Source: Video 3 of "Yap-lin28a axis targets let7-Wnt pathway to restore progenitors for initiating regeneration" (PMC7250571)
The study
The authors damage neuromasts, the small sense organs of the larval zebrafish lateral line, which contain hair cells, support cells and mantle cells, and study how the organ responds. In the treatment used here (LY+neo), larvae get the Notch pathway inhibitor LY411575 from 3 to 5 days post fertilization, then neomycin, which kills mature hair cells.

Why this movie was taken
To follow individual labelled cells live after LY+neo. It shows one neuromast of an atoh1a:TdTomato;sox2:GFP larva, anaesthetised and mounted in agarose, by confocal microscopy. Red should be TdTomato, a reporter for atoh1a (hair cell precursors and some hair cells); green should be GFP from a sox2 knock-in reporter (sox2 marks progenitors). Blue and white dots were added by the authors to mark tracked cells. Single panel. The printed clock runs from 24:00 to 39:24, apparently hours:minutes after LY+neo, about 6 min per distinct frame (inferred). Scale bar 10 µm.

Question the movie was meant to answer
What happens to the marked Tomato-labelled cells over time, and what is their sox2:GFP signal?

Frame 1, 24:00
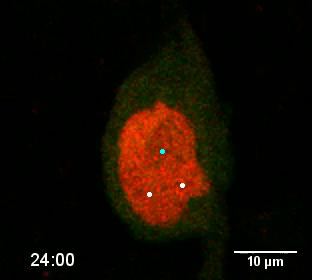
This is a neuromast, where hair cells normally sit centrally among sox2-expressing support cells, with mantle cells at the rim. In intact organs, Notch lateral inhibition limits how many support cells switch on atoh1a, the transcription factor that commits a cell to hair cell fate. Blocking Notch with LY lets more of them take that route, and neomycin then kills the mature hair cells, so the combination should deplete both hair cells and the support cells that would replace them. The experiment asks what the surviving atoh1a-reporter cells become: dividing hair cell precursors, mature hair cells, or something closer to support cells.

At 24 hours the organ looks badly reduced, its sox2:GFP body only about 20 by 30 µm, smaller than a typical larval neuromast. TdTomato-positive cells form one compact central cluster, about 13 by 20 µm, inside a rim of dim sox2:GFP cells. Thin GFP extensions at both poles are probably interneuromast cells. Three cluster cells are marked, but their borders are hard to resolve. Allowing for a little leakage from the bright TdTomato, GFP within the cluster is about as strong as in the TdTomato-negative tissue around it, so the marked cells probably carry sox2:GFP at the start, though overlying cells could contribute. Because TdTomato is long-lived, it shows that atoh1a was active, not necessarily that it still is.

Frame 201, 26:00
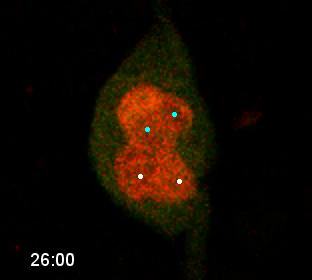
One atoh1a-reporter cell divides. The blue-marked cell rounds up at 25:36-25:48 with a TdTomato-poor centre, and from 25:54 two marks about 5.5 µm apart replace its one. The daughter nearer the organ's edge is then a bright ring around a dark crescent, probably condensed chromosomes that exclude the reporters. In other neuromasts, a support cell typically divides symmetrically to give two hair cells (PMC6433462), so regeneration could be under way, but division alone does not settle fate. Both daughters lie in TdTomato-positive territory, as expected when a stable protein is shared at division. The two white-marked cells remain together without dividing; their shared mark may mean they are sisters from an earlier division.

An unmarked support cell probably divides too. At 25:12 a TdTomato-negative sox2:GFP cell rounds into the cluster's flank; a GFP-poor bar crosses it at 25:18, two dark patches lie apart at 25:24, and two separate recesses remain at 25:30, as expected of a metaphase plate followed by two daughters. Another recess opens on the opposite flank at 25:36-25:48 without a resolved division. These neighbours leave the cluster hourglass-shaped.

An unmarked TdTomato cell beside the blue pair looks brighter and more orange, perhaps retaining more sox2:GFP, but no sustained GFP change is clear in the tracked cells. A faint granular red-channel cluster outside the organ comes closer from 25:36, to about 5 µm from its margin at 26:00; it may be a phagocyte or debris.

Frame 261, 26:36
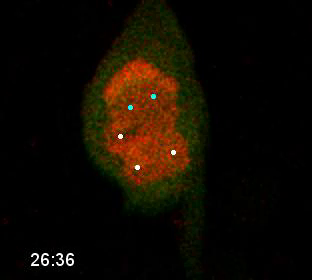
A second atoh1a-reporter cell has divided: one of the two white-marked cells gives two daughters about 5-6 µm apart at 26:36. Here the frames support the authors' tracking. At 26:24 a narrow TdTomato-poor bar crosses that cell, probably a metaphase plate whose condensed chromosomes exclude cytoplasmic TdTomato. By 26:36 the daughters lie roughly perpendicular to it, with a cleft between them at the cluster's edge, suggesting a cleavage furrow. One daughter now partly fills the cluster's waist beside the blue pair.

Two divisions within an hour show that these cells still proliferate after LY+neo. If the white pair are sisters, as guessed earlier, this would be a further round, unlike the usual single division of a hair cell precursor, but their shared origin is unproven.

The blue daughters stay adjacent, while their brighter neighbour goes from a rounded mass to a cap around them, probably as cells re-spread and repack. No tracked cell shows a clear sox2:GFP change, so fate remains open.

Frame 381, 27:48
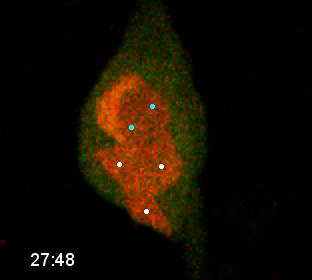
One newborn atoh1a-reporter cell, apparently a daughter of the recent white-marked division, is leaving the central cluster for the organ's edge. It starts as a rounded bulge, then by about 27:24 draws out into a tapered shape along the margin. By 27:48 it sits at the pole, joined to the other white-marked cells by a narrow neck, with no clear sox2:GFP layer outside it. The other two white-marked cells stay behind and end up closer together. This looks more like active spreading or crawling than passive post-mitotic relaxation, though neighbours could be squeezing it outward. In normal regeneration, sister hair cells usually stay paired near the centre, so this behaviour hints at a support- or mantle-like fate, but position alone cannot establish that.

The blue sisters remain adjacent while their brighter neighbour shifts from capping them to a crescent along one flank, with sox2:GFP tissue filling a notch below it. No tracked cell divides again or clearly gains sox2:GFP.

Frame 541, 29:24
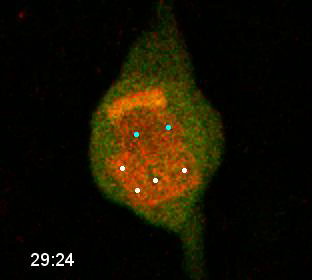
A third atoh1a-reporter cell appears to have divided. One white-marked cell rounds into a ring with a TdTomato-poor centre at about 28:18-28:36, consistent with mitotic rounding, though chromosomes and furrow are unresolved. By 29:06 two marks, about 5.5 µm apart, replace its one. By its continuous mark, it is the white cell that had not divided earlier. The four white cells would then be two sister pairs, and the reporter-positive pool is still expanding.

The earlier suggestion that a daughter was leaving for the edge needs correcting: its excursion was transient. It shortens and rounds by 28:18, then rejoins the cluster with sox2:GFP tissue outside it, weakening the hint of a mantle-like fate.

The blue sisters stay adjacent while their bright neighbour compacts into a bar across their pole-facing side. Their sox2:GFP begins to lag: about level with the white cells' when the blue cell divided, it now averages roughly 15% lower, even though GFP brightens across the organ. Their TdTomato lags as well, so a different optical plane could contribute. The white cells look slightly more orange, but relative to TdTomato-negative tissue their sox2:GFP has not risen, so the colour shift follows the organ-wide brightening rather than a fate change.

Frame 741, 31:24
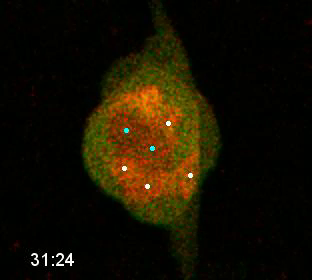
The white-marked atoh1a-reporter cells are dispersing around the blue pair. One, apparently a daughter of the latest division, sends a thin TdTomato-positive process up the pair's flank at about 30:24-30:42, and its mark follows by 31:00, about 7 µm in 36 minutes, ending near the bright unmarked neighbour. This order suggests active crawling, though neighbours could push it, and its mark is absent at 30:06-30:18, so its identity rests on the authors' tracking. Another white cell tapers along the edge; two stay at the opposite end. No further division is visible.

The blue sisters turn as a pair: the long axis of their dim territory swings nearly 60° between 30:24 and 31:24, with the line joining their marks, so mark placement alone is unlikely. Normal sisters rock against each other soon after division, for about 90 minutes on average (PMC7806267); this is some five hours after. Their sox2:GFP now averages about three quarters of the white cells', but TdTomato falls equally, so sox2 loss is not proven. The white cells around them resemble support cells around hair cells.

A granular red-channel visitor, probably a macrophage, circles the organ from 29:30 to 30:48. It passes from one flank around the far pole to the other flank, climbs to the polar process, and touches the shoulder at 30:48. At 30:54 a rounded gap about 4.5 µm wide, poor in both reporters, opens at one sister and is gone by 31:00. The visitor's unlabelled body or a change of plane could cause it; no engulfment is shown.

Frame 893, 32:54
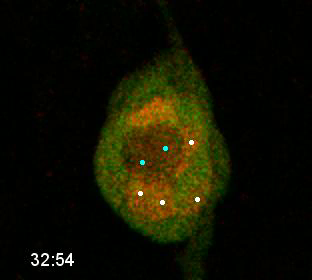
The blue-marked sisters are increasingly set apart as a paired core, as expected if they are becoming hair cells. By 32:24 they share a rounded, dim territory, still ringed at 32:54 by brighter sox2:GFP tissue, white-marked cells and the bright unmarked neighbour. Their sox2:GFP now averages about two thirds of the white cells'. Differentiated hair cells normally downregulate sox2 (PMC6363392), but TdTomato is almost as reduced here, so a different optical plane through the pair could explain part of the contrast.

The sisters swing back. The line between them turns by roughly 65°, mostly by 31:48, undoing the turn of the previous interval, and the long axis of their territory returns by about 45° over the same minutes. A turn that reverses is rocking rather than progress toward exchanging positions, as sister hair cells also do before, or instead of, switching places (PMC7806267).

The white-marked cells largely hold their places, one on the pair's flank and three toward the opposite end, without dividing. Their signal looks more yellow because TdTomato falls; their sox2:GFP stays about a quarter above that of TdTomato-negative tissue, so they keep it without a cell-specific gain. Meanwhile sox2:GFP cells fill a marginal notch, smoothing the organ's outline, probably by spreading and repacking.

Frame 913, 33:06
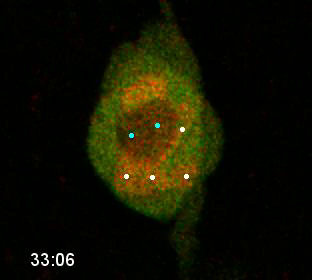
The blue-marked sisters keep their state as a paired core over these 12 minutes. They stay the same distance apart, and the line joining them turns only about 10°, so the larger turns seen earlier do not continue. Their territory stays dim in sox2:GFP and keeps weak TdTomato, even as the whole organ shifts in the field at 33:06. That persistence makes a momentary focus accident less likely, although a stable optical plane through the pair could still contribute. It fits, without proving, sisters differentiating as hair cells and losing sox2.

The white-marked cells remain around this core, still with mixed TdTomato and sox2:GFP. The three at the far end now lie in a nearly straight row, and their TdTomato forms a more continuous band where a sox2:GFP-rich gap had set the third apart, probably through small shape changes or a different plane. The flank cell's mark slips slightly toward them relative to the pair. No cell divides or clearly changes fate.

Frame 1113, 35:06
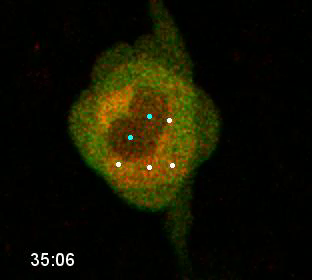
The blue-marked sisters are turning together as a unit within their ring of neighbours. Their dim territory turns about 30° between 33:06 and 34:36, mostly after 33:42, and keeps that tilt; the line joining their marks goes with it, briefly overshooting at 34:24. The bright neighbour swings the same way, from the pole-facing side to one flank, and the flank white-marked cell moves with them by about 4 µm before slipping back. Unlike the earlier swing, this turn is not undone. Sister hair cells in normal neuromasts rock and often exchange positions, but within about three hours of division on average (PMC7806267); this partial turn comes seven to nine hours after, so it could be late rocking or repacking of the surrounding cells.

By 35:06 the territory is two-lobed, one lobe per sister. Because low sox2:GFP travels with these cells, a fixed optical effect becomes less likely, supporting hair cell differentiation without proving it; their sox2:GFP and TdTomato both average about 60% of the white cells'.

The three far white-marked cells do not circle with the pair; they close in on it slightly. Their TdTomato blends with sox2:GFP into a more continuous surrounding band, consistent with a support-like state, while the organ broadens and rounds. No marked cell divides.

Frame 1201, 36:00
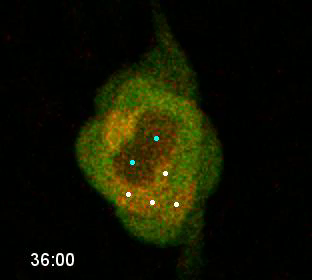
The blue-marked sisters have stopped turning and now hold their orientation as a two-lobed, sox2:GFP-poor core, their marks about a fifth farther apart. If the earlier swing was part of hair cell rotation, it ended well short of an exchange of positions. The low sox2:GFP still fits hair cell differentiation. Their territory nearly fills with mixed signal at 35:24, but the whole organ blurs in that one time point and the core is dim again by 35:30, so this is movement or defocus rather than sox2 recovery; it also shows that the contrast is seen only in a plane through the pair.

The flank white-marked cell is placed progressively farther down the pair's side toward the other three, covering about one sister spacing, mostly before 35:42. A TdTomato-rich strip already lay where it settles, so part of this may be re-marking rather than crawling. By their marks, all four white cells now lie toward one end, retaining TdTomato mixed with sox2:GFP, consistent with a support-like state. The bright unmarked neighbour compacts and looks yellower, though a specific sox2 gain is unproven. No marked cell divides.

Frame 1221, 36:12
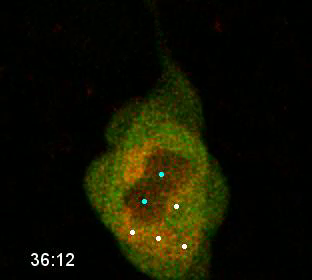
The neuromast keeps its organisation over these 12 minutes: a sox2:GFP-poor pair of blue-marked sisters inside a ring of sox2:GFP-positive cells. The whole organ, including the process at its pole, shifts together, so the larva or mount has probably moved and this displacement is not cell migration. The sisters' two-lobed territory survives the shift, still with weak TdTomato, which is consistent with hair cell differentiation. The line between their marks tilts about 15° by 36:12, but the territory does not clearly turn with it, so mark placement is more likely than renewed rotation.

The four white-marked cells keep their places around the core without dividing. The three at the far end spread slightly, and mixed TdTomato and sox2:GFP reaches further toward that pole, through small shape changes or a different plane; they remain support-like. The bright unmarked neighbour flattens again into a strip along the pair's flank, showing that its earlier compaction was not lasting.

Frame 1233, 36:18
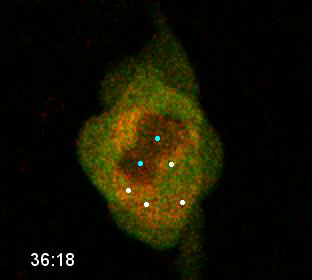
The neuromast keeps its organisation over these 6 minutes: two blue-marked sisters remain a sox2:GFP-poor core inside a ring of sox2:GFP-positive cells. The whole organ shifts together, including the process at its pole, so this is movement of the larva or recentring of the field, not migration. The sisters' two-lobed territory keeps its tilt and weak TdTomato through the jump, consistent with hair cell differentiation but not proof of it.

The far pole is now fully in view, and a TdTomato-poor, sox2:GFP-positive cap lies beyond the three far white-marked cells. That places them between the core and the rim, where support cells usually sit, and weakens the idea of a mantle-like fate. The middle mark slips toward one neighbour, bending the row, but this is probably re-marking or a changed plane, as cell borders are unresolved. TdTomato rises relative to sox2:GFP across the ring, so no cell-specific fate change is evident, and no marked cell divides.

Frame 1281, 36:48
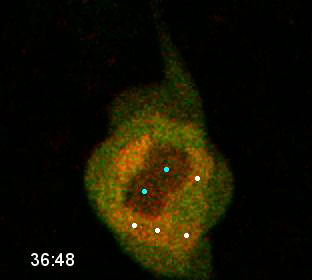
The blue-marked sisters stay a compact, sox2:GFP-poor pair whose outline smooths. Their two-lobed territory loses its waist and becomes more oval by 36:36-36:48, while the line joining them tilts only about 10° and their spacing shows no lasting change. They keep weak TdTomato, and both reporters average about half the white cells' level, still consistent with hair cell differentiation. The waist probably fills because the neighbouring TdTomato-positive strip draws back from between the sisters, although a slightly different plane could do the same.

The flank white-marked cell is placed about 4 µm back up the pair's side at 36:24, and stays there. A TdTomato-rich strip already ran along this flank, so one elongated cell marked at different points is more likely than a fast crawl. The white cells therefore flank and underlie the core, as support cells would.

Toward the opposite pole, the dim sox2:GFP shoulder beside the thin process remains, as it was before. TdTomato relative to sox2:GFP fluctuates across the ring, so no cell-specific gain is evident, and no marked cell divides.

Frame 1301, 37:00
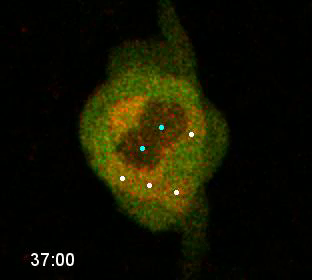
The neuromast keeps its organisation over these 12 minutes, with the blue-marked sisters still a sox2:GFP-poor pair inside a sox2:GFP-positive ring. The organ and its polar process shift together, mostly by 36:54, so this is larval movement or recentring, not migration. The sisters' spacing and orientation barely change, and they keep weak TdTomato, still consistent with hair cell differentiation.

The sisters' territory is oval at 36:54 but has a waist again by 37:00, where the bright unmarked neighbour broadens into a wedge between them. The smoothing was therefore short-lived; the neighbour probably changes shape against two separate cells, though a small change of plane could also expose the cleft.

The white-marked cells stay beside and beneath the core without dividing. The far three become more evenly spaced, within the uncertainty of mark placement, and still mix TdTomato with sox2:GFP, as support-like cells would. GFP looks relatively stronger across the ring, so no cell-specific sox2 gain is evident.

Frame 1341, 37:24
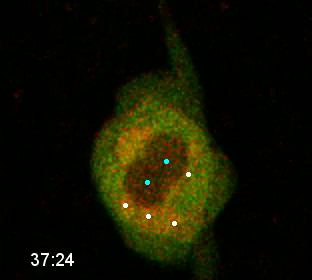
The neuromast keeps its organisation over these 24 minutes: two blue-marked sisters remain a sox2:GFP-poor core with weak TdTomato, enclosed by sox2:GFP-positive cells. This persistence is consistent with the pair differentiating as hair cells, without proving it. The organ and its polar process shift together more than once, so this is larval movement or recentring of the field, not migration.

The sisters' marks spread by about a third at 37:06, then return over the next 18 minutes to their original spacing with almost the same orientation, so the pair neither separates nor resumes rotating. The bright unmarked neighbour thins to a strip, broadens into a wedge by 37:18, then narrows, and the waist of the core varies with it. Such reversals suggest fluctuating cell contacts or focal plane rather than a lasting rearrangement.

The four white-marked cells stay beside and beneath the core without dividing, in mixed TdTomato and sox2:GFP signal, still support-like. The flank mark settles slightly nearer the pair, mostly in one step, so re-marking within one elongated cell is likelier than crawling.

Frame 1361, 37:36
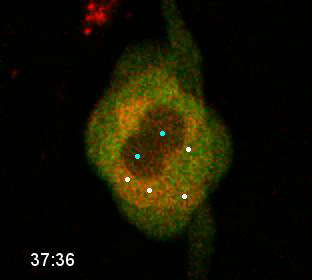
The neuromast keeps its organisation over these 12 minutes: the blue-marked sisters remain a sox2:GFP-poor, two-lobed core with weak TdTomato, still consistent with hair cell differentiation, inside a sox2:GFP-positive ring. Their marks spread by about a fifth with almost the same orientation, but a similar spread at 37:06 reversed, so this is not yet separation. The whole organ and its process shift together, so this is not migration.

The four white-marked cells stay around the core without dividing. The last of the far row steps away from its neighbour at 37:30 and stays there; re-marking or slight stretching is likelier than crawling. TdTomato rises relative to sox2:GFP across much of the ring, so no cell-specific fate change is evident.

Outside the organ, a granular, GFP-negative cluster of red-channel signal appears at 37:30 and is about 7 µm farther toward the pole by 37:36. It resembles the visitor that circled the organ at 29:30-30:48, so a macrophage carrying fluorescent granules is the likelier reading; macrophages engulf hair cell debris after neomycin in other work (PMC7820375). Drifting autofluorescent debris remains possible for this brief sighting.

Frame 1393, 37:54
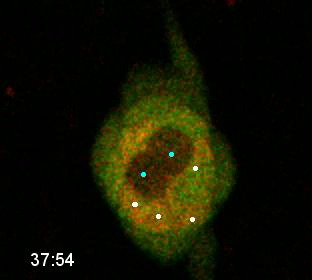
The neuromast keeps its organisation over these 18 minutes: the blue-marked sisters remain a sox2:GFP-poor core with weak TdTomato inside a sox2:GFP-positive ring, still consistent with hair cell differentiation. The wider spacing at 37:36 is not separation, since their marks draw closer by 37:48 and part again by 37:54. The line between their marks tilts one way and then the other while their territory holds its axis, so there is no rotation. The bright unmarked neighbour thins from a patch to a strip along their flank and the core's waist softens by 37:54, a change that has reversed before.

The four white-marked cells stay around the core, undivided and support-like. The last of the far row is marked close to its neighbour at 37:48, then farther away again, favouring re-marking within unresolved borders over stretching or crawling.

The granular cluster outside the organ is gone by 37:42, although the whole-field shift should have kept it in view. It left the optical plane or moved away; so short a visit cannot itself separate a macrophage from debris, but the earlier granules that circled the organ favour a macrophage.

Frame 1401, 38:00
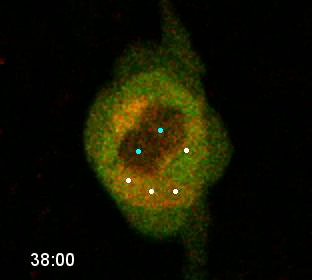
The neuromast keeps its organisation over these 6 minutes: the blue-marked sisters remain a sox2:GFP-poor core with weak TdTomato inside a sox2:GFP-positive ring, still consistent with hair cell differentiation but not proof of it. The organ and its polar processes shift together, so the larva moved or the field was recentred; the cells did not migrate.

The sisters' marks draw about a tenth closer and tilt by under 10°, within their recent back-and-forth, so they neither separate nor rotate. The bright unmarked neighbour bulges again between them and the core regains its waist, so the softening at 37:54 did not last. Two distinct cells probably persist beneath these changes in contact or focal plane.

The four white-marked cells stay around the core, undivided and in mixed TdTomato and sox2:GFP signal, as support-like cells would. The last of the far row is again marked close to its neighbour, while the surrounding signal hardly rearranges, which further favours re-marking over crawling.

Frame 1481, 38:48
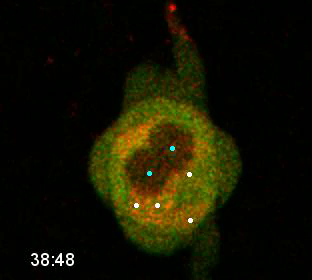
The neuromast keeps its organisation over these 48 minutes: the blue-marked sisters remain a two-lobed, sox2:GFP-poor core with weak TdTomato, still consistent with hair cell differentiation. Their spacing and orientation fluctuate without a sustained trend, and the waist beside the bright unmarked neighbour persists, as expected for two separate cells. Their sox2:GFP averages about two fifths of the white cells'.

The four white-marked cells stay undivided in mixed TdTomato and sox2:GFP signal, still support-like. The last of the far row is marked farther from its neighbour at 38:06 and stays so through 38:48, with TdTomato extending around it. The spread now lasts longer than before, so slight stretching is more plausible, though re-marking remains possible.

Dim sox2:GFP cells, perhaps mantle cells, bulge beyond the brighter ring on one flank throughout the interval, and those on the other flank become clearer by 38:48, through repacking or a changed plane.

Granular red-channel signal appears along the polar process only at 38:48. Like the earlier visitors, it is probably a macrophage carrying fluorescent debris, though drifting autofluorescent material is not excluded; its abruptness argues against the process switching on atoh1a.

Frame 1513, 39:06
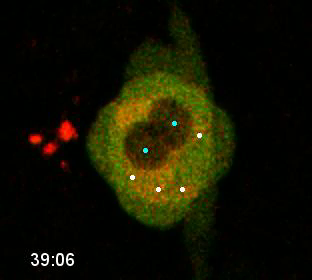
A motile cell, probably a macrophage, is travelling around the neuromast. Its granular red-channel signal lies beside the polar process at 38:54, strings out along the organ's shoulder at 39:00, and gathers beside the flank by 39:06, covering roughly 8-16 µm per frame relative to the organ. The granules stay together, change arrangement and follow the curved margin, as a crawling phagocyte would and drifting debris would not; the route is nearly the reverse of that taken by the visitor at 30:12-30:24. Their cargo could be fluorescent hair cell remains or autofluorescent material; no engulfment is visible.

The organ itself keeps its organisation: the blue-marked sisters remain a two-lobed, sox2:GFP-poor core with weak TdTomato, still consistent with hair cell differentiation. The white-marked cells stay around them, undivided and support-like. The last of the far row is marked close to its neighbour again from 38:54, so the stretching I suggested now looks unlikely. The flank mark drops at 39:00 and returns higher at 39:06 without matching tissue rearrangement, probably re-marking within unresolved borders.

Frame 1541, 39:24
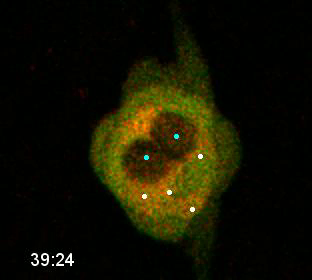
The probable macrophage pauses beside the neuromast and then leaves. Its granules pack into a compact mass near the flank at 39:12, loosen into small puncta by 39:18 and are gone by 39:24, when it has crawled away or out of the optical plane. A narrow gap separates the granules from the organ throughout, so the frames give no evidence that it engulfs a neuromast cell.

The blue-marked sisters end as two clear sox2:GFP-poor lobes with weak TdTomato, the orientation of their territory little changed. The core fills with mixed signal at 39:18, but the organ blurs and its two channels separate, so this is movement or defocus, not sox2 recovery. The bright neighbour again compacts into the waist.

Over the movie, one division gave the blue pair, probably differentiating as hair cells, and two apparent divisions gave four white-marked cells, which remain around them. The blue pair's sox2:GFP and TdTomato fell gradually from about the white cells' level to less than half of it, while the white cells' sox2:GFP stayed about 1.3 times that of TdTomato-negative tissue, as support-like cells would keep it. TdTomato-positive cells therefore probably contribute to both fates, although no hair bundle or mature hair cell marker is shown.

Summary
In a neuromast, sox2-expressing support cells surround hair cells and replace them through dividing precursors that switch on atoh1a. Notch signalling normally limits how many support cells do so. LY should push more of them down this route, and neomycin kills mature hair cells, leaving the small organ seen at 24:00: a compact TdTomato-positive cluster inside dim sox2:GFP cells.

Three marked cells divided or apparently divided, at 25:54, 26:36 and 29:06, and an unmarked TdTomato-negative sox2:GFP cell probably divided at about 25:18-25:30. The blue-marked cell gave two sisters and the white-marked cells gave four daughters, which dispersed around the sisters (31:24). The sisters' reporters faded gradually from about 28:00, and by 32:24 they formed a dim core. They swung one way and back (30:24-31:48), turned about 30° between 33:06 and 34:36, then held that tilt as a two-lobed pair. The white-marked cells stayed beside and beneath them, undivided. By 39:24 the organ was broader, with mixed sox2:GFP and TdTomato around two distinct dim cells, an arrangement resembling hair cells among support cells.

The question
The movie answers this largely. The division counts lean on the authors' marks; mitotic structures show best at 25:54 and 26:24-26:36, and one white mark is missing at 30:06-30:18. The two fates separate because the blue pair loses signal, not because the white cells gain it. Blue sox2:GFP falls steadily from the white cells' level around 24:00-26:00 to about three quarters by 31:00, half by 36:00 and two fifths at the end, as expected of differentiating hair cells, which downregulate sox2 (PMC6363392). The white cells' sox2:GFP roughly doubles, but so does that of TdTomato-negative tissue, and their ratio stays near 1.3. They therefore keep sox2:GFP, which they probably carried from the start, rather than raising it specifically, so atoh1a-reporter cells probably also produce support-like cells. Unresolved borders, possible differences of plane and the absence of a mature hair cell marker leave fate unproven.

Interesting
The presumed hair cells end with less than half the TdTomato of the support-like cells, although the reporter marks atoh1a history. They may have shut off atoh1a and diluted or degraded the protein, or the plane may cross them differently, since both reporters fall in parallel. In the study's neomycin-only movie, a newborn pair is still bright about five hours after dividing while older hair cells are dim, which fits a slow loss. The contrast is fairly certain; the cause is not. Z-stacks, a myo6b reporter and atoh1a in situ could test it.

All three marked divisions fall within about three hours, and none follows among marked cells for ten. The cells may share a limited proliferative response after LY+neo, perhaps as Notch signalling recovers. Confidence is low with three cells in one organ; EdU pulses, a Notch reporter and varied LY washout times would help.

Granular red-channel visitors come repeatedly: faintly at 25:36-26:06, around the organ and touching it at 29:30-30:48, briefly at 37:30-37:36, and around it again at 38:48-39:18. The two circuits along the margin are best explained by a macrophage, but one visitor is not shown to account for all four. A gap poor in both reporters appears at one blue sister only at 30:54, just after contact; no engulfment is visible. In other work macrophages clear neomycin-killed hair cells, yet their loss has only a minor effect on regeneration (PMC7820375). An mpeg1 reporter could test identity.

